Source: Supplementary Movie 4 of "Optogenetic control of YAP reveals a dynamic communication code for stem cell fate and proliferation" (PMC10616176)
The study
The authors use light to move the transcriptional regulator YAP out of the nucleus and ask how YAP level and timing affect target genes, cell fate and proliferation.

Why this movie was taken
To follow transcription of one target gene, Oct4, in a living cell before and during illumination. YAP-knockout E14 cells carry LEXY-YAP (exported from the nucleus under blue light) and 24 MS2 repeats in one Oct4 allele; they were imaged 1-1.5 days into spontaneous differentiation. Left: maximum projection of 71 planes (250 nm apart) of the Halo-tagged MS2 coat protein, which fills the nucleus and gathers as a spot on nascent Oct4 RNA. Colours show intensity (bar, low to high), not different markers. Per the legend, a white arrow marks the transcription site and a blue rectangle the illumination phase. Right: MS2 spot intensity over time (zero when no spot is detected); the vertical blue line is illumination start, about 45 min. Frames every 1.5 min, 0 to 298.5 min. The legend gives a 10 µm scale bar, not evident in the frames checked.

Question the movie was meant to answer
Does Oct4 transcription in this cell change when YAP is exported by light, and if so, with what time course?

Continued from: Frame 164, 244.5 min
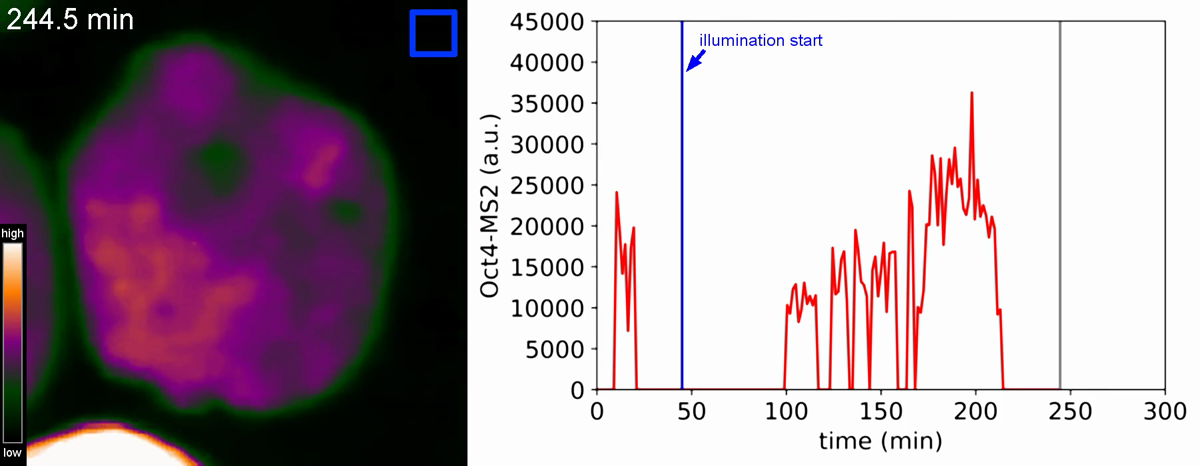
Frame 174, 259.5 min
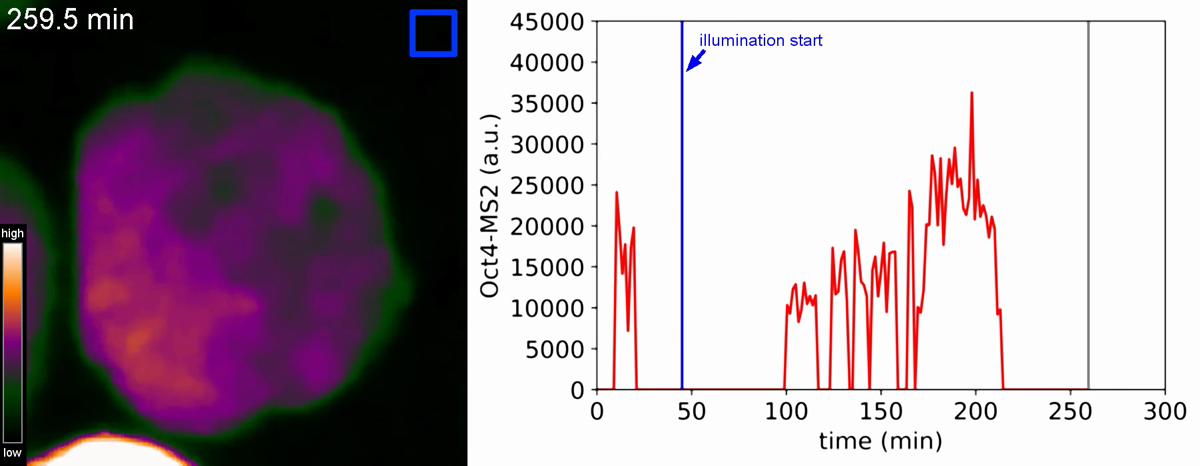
The tagged Oct4 allele does not resume strong firing, but it is probably leaking a few transcripts. The weak brightening beside the smaller dim body recurs there, splitting into two faint points at 249 min, lengthening at 252 min, then sharpening into a small compact spot at 256.5 to 258 min, before disappearing by 259.5 min. Its recurrence beside the same landmark fits a real locus, where the promoter starts an occasional polymerase without building a convoy. The trace stays at zero, so this output would be below detection. The paired points could be sister copies, but are too faint to tell. The recurrence weakens my 231 min reading of free coat protein, though that is not excluded.

Strong firing has now been absent for about 45 minutes under light, as long as the continuous phase lasted.

The nucleus rounds up as its lobe recedes, while free coat protein stays concentrated opposite the site, so the lobe did not cause that unevenness.

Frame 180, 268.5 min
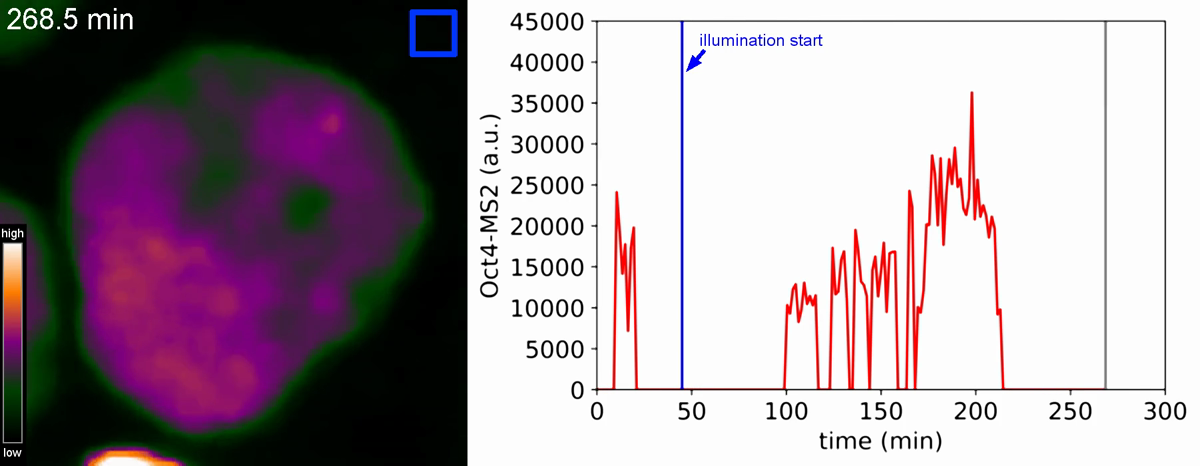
The tagged Oct4 allele is probably transcribing again at a low level, about 50 minutes after strong firing ended. A soft brightening beside the smaller dim body at 261 min sharpens by 262.5 min, grows into an elongated compact spot that is clearest at 265.5 to 267 min, then shrinks by 268.5 min. It holds through five consecutive time points near the same landmark, which free coat protein would rarely do, and this strengthens the case for a real locus. If each RNA stays only minutes, the promoter has probably started several polymerases, too few to form a dense convoy.

The trace still reads zero, so the signal was probably too weak to be called; zero therefore overstates the shutdown. The allele seems able to restart under light, but whether this becomes a burst is open.

As the very bright neighbour recedes, the free coat protein opposite the site softens slightly but stays concentrated over about a third of the nucleus. Pressure from that neighbour therefore explains little of the unevenness.

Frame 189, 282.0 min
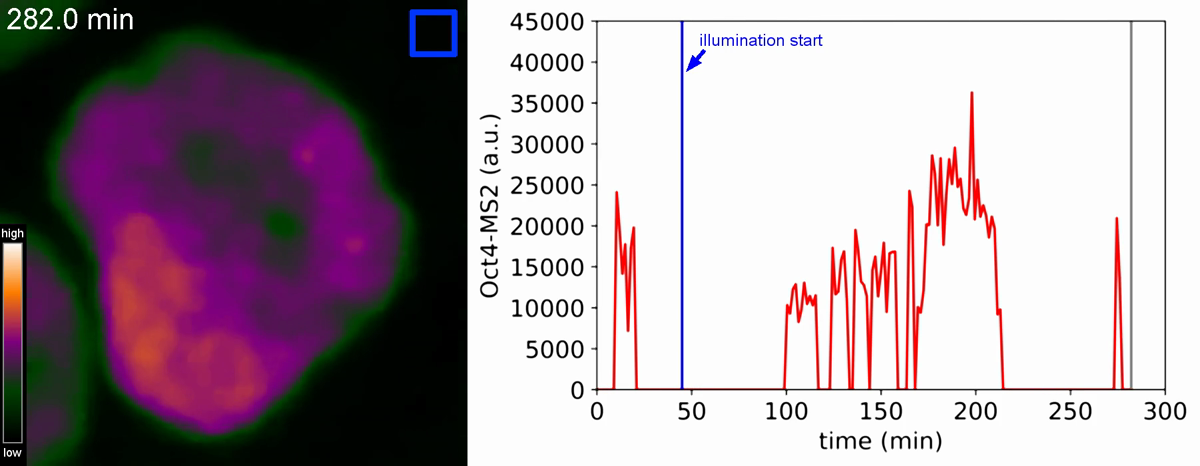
The tagged Oct4 allele fires a true burst again, ending nearly an hour without detected transcription, so the earlier shutdown was a long pause rather than lasting repression. The weak site near the smaller dim body is already compact and bright at 270 min, broad by 273 min, and peaks at 274.5 min, when the trace first calls it at about 21,000. The trace halves by 276 min and reads zero by 277.5 min. Counting the uncalled start, the burst lasts about 8 minutes. This growth from the same place strongly supports the low-level firing inferred at 268.5 min: a few early polymerases were probably joined by a dense convoy.

The burst drains quickly. The site narrows at 277.5 min and becomes a faint streak at 279 min. By 282 min two weak points lie near the edge, and neither is securely the site. Its size and brevity resemble the pre-light burst more than the long active phase, so any boost from YAP loss may be fading, though one burst cannot show this.

Free coat protein concentrates opposite the site again although the very bright neighbour has left the field, so crowding by that cell alone does not explain it.

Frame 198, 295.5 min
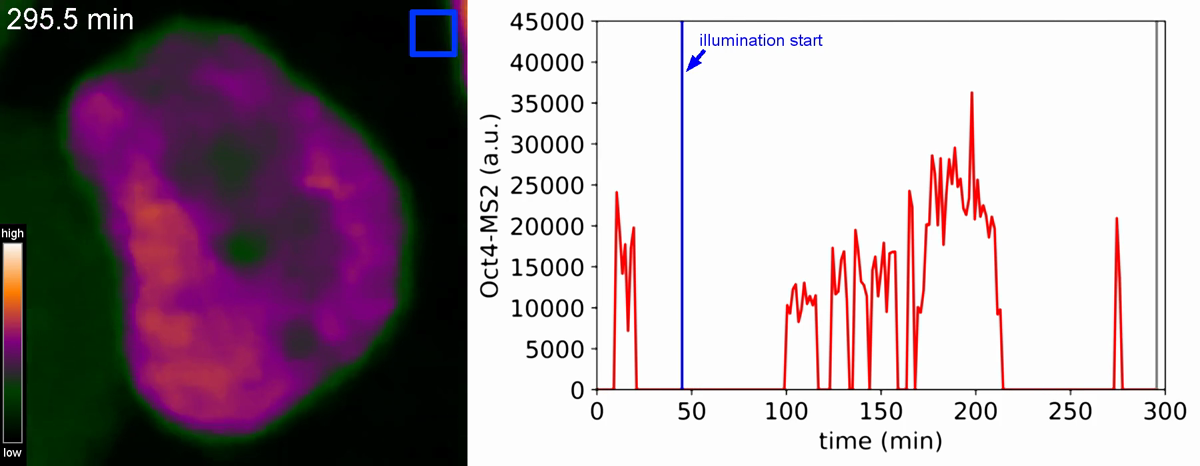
The tagged Oct4 allele has gone back to little or no transcription after its last burst, though it may be starting again. The trace has stayed at zero for about 18 minutes. Weak brightenings near the nuclear edge appear at 285 min, fade by 288 to 291 min, then return as a streak at 292.5 min, strengthen at 294 min and turn ragged by 295.5 min. Sparse initiation would look like this, but the signal is no brighter than free coat protein, and it lies farther from the smaller dim body than before.

Across the movie, the long active phase began about 55 minutes into light and lapsed while light continued. Delayed, intermittent derepression after YAP export fits, but one cell without an unlit control cannot establish it.

The edge indentation smooths out by 288 min as a third dim pocket appears just inside it, probably an envelope fold or a nucleolus turned into view.

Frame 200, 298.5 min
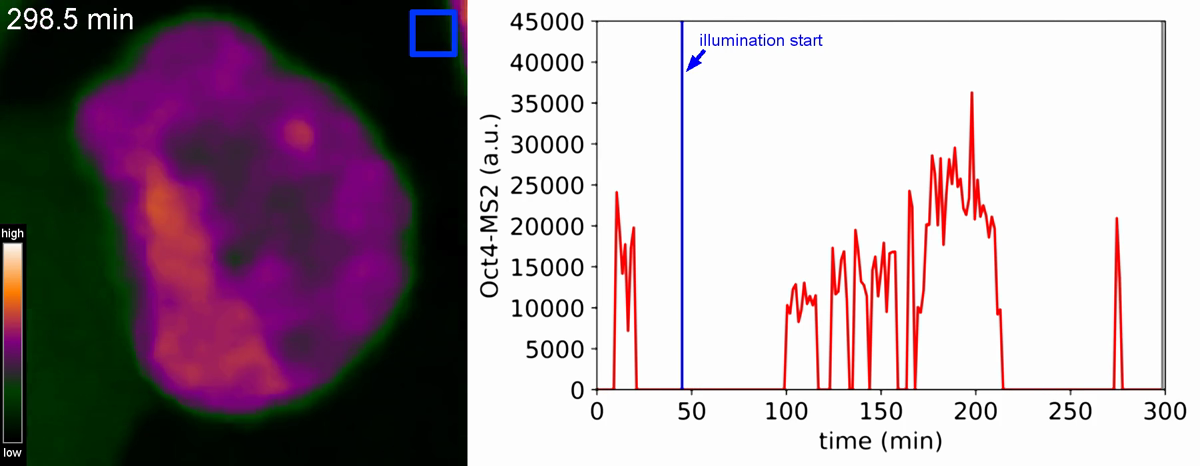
The tagged Oct4 allele is probably restarting as the movie ends. The ragged signal near the nuclear edge condenses into a small compact spot by 297 min, then becomes rounder and brighter by 298.5 min, standing out from its dim surroundings. That sharpening is what several polymerases loading on one gene would produce, and it makes my 295.5 min alternative of free coat protein less likely. The trace still reads zero, but it missed a plain site for several minutes before the previous burst was called, so whether a full burst follows is unknown.

A restart about 20 minutes after the last burst shows the allele probably still switching on and off under light, neither locked on nor shut down. Counting only detected signal, it was on for roughly a quarter of the time before light and about two-fifths after, nearly all of that between 100 and 214 min. In this cell, any effect of YAP export on Oct4 is therefore delayed and transient; replication or chance bursting could still explain it.

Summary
RNA made from the tagged Oct4 allele binds coat protein, so a bright spot reports nascent transcripts. Before light, with YAP presumably still in the nucleus, the allele was mostly off, with one burst at about 10-21 min, peaking near 24,000. Blue light from 45 min should export LEXY-YAP within minutes and keep it out, as it does in the companion LEXY-YAP movie, but the allele stayed undetected until about 100 min, with weak signal at the site from perhaps 85-90 min. It then fired in pulses near 10,000-19,000, rising to 24,000 at 165 min, with brief gaps suggesting that initiation lapsed and nascent RNAs drained away, although several gaps were partly missed detection. From about 168 min firing became continuous, mostly 18,000-30,000 with a one-point peak near 36,000 at 198 min, probably because new polymerases loaded before earlier ones finished. Despite continued light, it stopped at about 214 min. Weak recurring brightenings suggested sparse initiation before a short burst at about 270-277 min, near 21,000. A compact spot at 298.5 min, not called by the trace, suggests another start. Throughout, the nucleus changed shape and its free coat protein became uneven.

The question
Partly. Oct4 transcription in this cell changed under light: a delay of about 55 min, stronger and longer firing from 100 to 214 min, then mostly silence. The 0 and 130.5 min frames contrast no site with an active one; the trace at 226.5 min shows the build-up and shutdown, and at 298.5 min the later burst. The direction suggests that nuclear YAP restrains Oct4, with slow relief after export that then fades under constant light, as an adapting response would. The companion movie of permanent YAP loss agrees in direction: the knockout field shows about 8 marked Oct4 sites at a time, the wild-type field about 0.2. Other work had YAP and TEAD2 activating Oct4 in mouse embryonic stem cells, while YAP can also recruit repressors elsewhere (both cited in PMC7367178), so the sign may depend on cell state. Cause is not shown here: YAP is not imaged in this cell, the baseline is 45 min with one burst, and there is no unlit control. Chance bursting, locus replication, differentiation or light itself could contribute.

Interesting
Oct4 output grew in steps, from separate pulses to continuous firing of nearly twice the strength. YAP loss may raise both polymerase loading and burst frequency, or replication may have added a second tagged copy. The rise is clear, its cause uncertain. A replication marker, with many lit and unlit cells, would separate these.

Weak brightenings recurred near one landmark during the silence and preceded the bursts at 100 and 273 min. The promoter may leak single transcripts before full bursts. I am moderately confident, because most are no brighter than uneven free coat protein. Labelling the locus independently and measuring there at every time point, or single-molecule RNA FISH, would test this.

Free coat protein became concentrated on one side as the nucleus reshaped (226.5, 259.5 and 298.5 min). This began before the very bright neighbour arrived and outlasted it. A maximum projection keeps only the brightest plane, so thickness alone is a weak explanation; tilting toward the lens, folding, an overlapping nucleus or true enrichment all remain possible, and the sharper inner edge late on favours folding or overlap. I am fairly unsure. The original planes, with an envelope marker and an inert nuclear protein, would decide.

